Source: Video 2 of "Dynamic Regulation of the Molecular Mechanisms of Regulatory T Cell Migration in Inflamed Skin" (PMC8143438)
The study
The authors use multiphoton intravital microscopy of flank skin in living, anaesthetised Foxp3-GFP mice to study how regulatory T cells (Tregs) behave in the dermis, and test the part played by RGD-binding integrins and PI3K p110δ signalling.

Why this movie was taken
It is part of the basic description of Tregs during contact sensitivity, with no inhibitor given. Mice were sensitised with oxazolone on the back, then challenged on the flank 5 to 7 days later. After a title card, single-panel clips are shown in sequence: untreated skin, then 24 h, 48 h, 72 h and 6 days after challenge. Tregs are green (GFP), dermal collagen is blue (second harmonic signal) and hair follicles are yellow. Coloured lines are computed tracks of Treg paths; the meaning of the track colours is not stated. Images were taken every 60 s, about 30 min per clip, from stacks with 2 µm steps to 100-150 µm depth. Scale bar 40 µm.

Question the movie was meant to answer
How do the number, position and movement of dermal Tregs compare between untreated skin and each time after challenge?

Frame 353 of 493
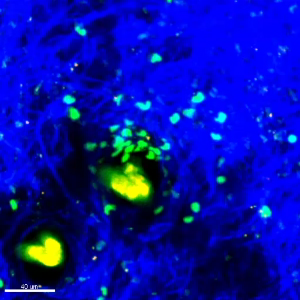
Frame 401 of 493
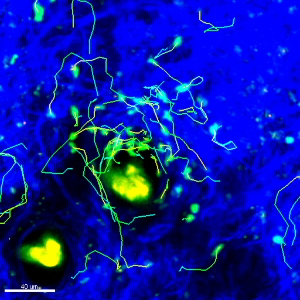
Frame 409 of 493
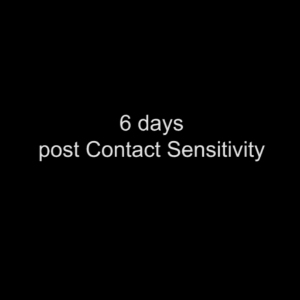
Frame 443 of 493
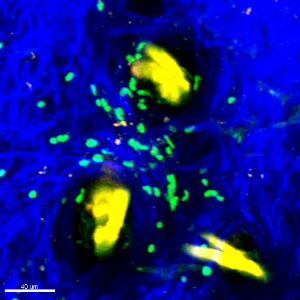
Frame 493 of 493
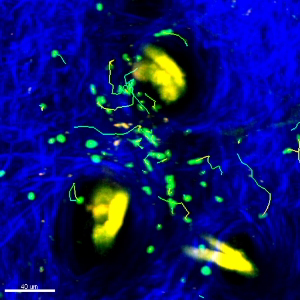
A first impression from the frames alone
Number and motility separate at 6 days: Tregs stay numerous but most stop, while a few keep near-normal speed. Seen: the count remains high and most cells hold position, yet the few crawlers cover long paths at speeds similar to earlier clips. This looks like a change in the fraction of moving cells more than a general slowing. Inference: there may be two states, such as settled residents and recent arrivals, or intermittent switching with longer pauses. The background asks about movement but does not predict this kind of change.

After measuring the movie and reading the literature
Skin Tregs mostly stop at six days
Six days after a skin allergy reaction, the protective T cells are still numerous but most have stopped moving (34 of 55 tracked cells never moved), while the ten that kept crawling were not measurably slower than cells at three days; the paper already states the first part and plots the second.

Regulatory T cells gather around hair follicles in allergic skin and crawl actively for days. The first reader noticed that at six days they remain numerous yet mostly still, with a few crawling at ordinary speed. That is correct for the one field shown. No second six-day field exists in the movies opened, and no cell is marked by origin, so generality and cause are untested.

I used Video 1, the same recordings without painted tracks. Detected cells fell only from about 59 to 51 per time point between 72 h and 6 d. Without tracking, the share of positions still occupied ten minutes later rose from 0.28 to 0.67, close to untreated skin at 0.61. The same measure gave 0.72 in the RGD-treated panel, where crawling nearly ceases, and 0.33 in its control. With tracks, 34 of 55 cells never moved at 6 d against 17 of 81 at 72 h; sustained movers were 10 of 55 against 47 of 81. The contrast with 24 h was not significant. Movers ran at 2.57 and 2.36 um/min; the match holds across thresholds of 3 to 8 um but not at 10, and a 20% slowing could be missed with ten cells.

Is this fewer movers or general slowing? Slowing every 72 h cell to the 6 d mean would leave movers at 1.53 um/min and too few long excursions. Reducing only the moving fraction fits best in 210 of 300 bootstraps from 72 h, yet in only 89 of 300 from 48 h. So the reader's preference is favoured, not proven. Two modes are not preferred at 6 d. One isolated cell waits, crawls and stops; three other apparent switchers could be identity swaps. Signal fades in the 6 d clip without a change in moving fraction.

The paper already reports the essential point: Tregs persist in diffuse clusters and 70% are immotile. Figures 1B and 1C plot the speeds, including a fast 6 d tail and a significant excess over untreated skin, which "returning to basal levels" underplays. Pooled Figure 1C, by eye, hints that movers may also slow. Figure 2B shows collagen partly restored at 6 d, one possible contributor. Other work shows mixed resident and recirculating CD4 cells and fast Treg turnover.

Verdict: real, already in the paper; what is left is a small one-field addition.

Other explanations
Uniform slowing as the whole cause: cannot produce both the many still cells and the fast movers, but the 48 h comparison by KS and pooled Fig 1C leave room for it; 0.15. Fewer movers plus mild slowing: not excluded (power 37% at 0.8); 0.25.
Fixed residents plus new arrivals: untested, no lineage mark. Mixed origins plausible from other work; 0.2 as a contributor.
Intermittent switching with longer pauses: 11 of 55 tracks at 6 d are intermittent, but only 1 of the 4 inspected is isolated enough to trust; 0.4 as a contributor.
Collagen recovery: Fig 2B shows fibre coverage lowest at 72 h and partly restored at 6 d, so a denser dermis could hinder cells. Correlation only; 0.2 as a contributor.
Imaging artefact: over the 6 d clip GFP falls from 24 to 17 and collagen signal from 127 to 106, but the moving fraction is flat (0.12, 0.15, 0.13) and movers keep speed; poor tissue health from the start is not excluded; 0.1.
Field choice: one 6 d field, though the paper's own 6 d data (3-6 mice per group) are 70% immotile; low for the immotile part.
Track display: lines are drawn for migratory Tregs only, so they cannot give a fraction; the persistence measure avoids this.

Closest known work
Nearest: PMC8143438 (source, opened): same result, 70% immotile at 6 d with a fast tail plotted. Left as new: only that mover speed in this one field is not measurably different from 72 h (10 against 47 cells), and one isolated cell that stops and goes.
PMC4866325 (Collins 2016, passages opened): resident and recirculating CD4 cells together in previously inflamed skin; cluster cells are confined but as fast as others. Differs: motility imaging was of HSV-specific conventional CD4 cells, which stay motile.
PMC6534040 (Ikebuchi 2019, passages opened): photoconversion in contact hypersensitivity; skin Treg number stable on days 2-4 while about half are replaced in half a day. Same model type; no motility in the passages read.
PMC12206477 (Norman 2025, passages opened): dermal Tregs about 2.3 um/min after first challenge, 3.4 after a second; no moving fraction at 6 d in the passages read.
Chow 2013, J Immunol 191:3049: no open copy found, not read; the source describes it as showing mostly static Tregs at rest and a larger migrating proportion in inflammation.

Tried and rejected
Uniform scaling to 6 d as the sole account: fails on the excursion tail for 48 and 72 h, but beats fraction-only by KS for 48 h. Mover match as a product of the 5 um threshold: rejected, holds from 3 to 8 um. Two modes at 6 d: not favoured. Decline through the clip from photodamage: absent. 24 h as a strong contrast: mover fraction does not differ significantly from 6 d (p=0.14), and static dendritic shapes are tracked there. Switching as a general finding: only 1 of 4 inspected cases is clean.

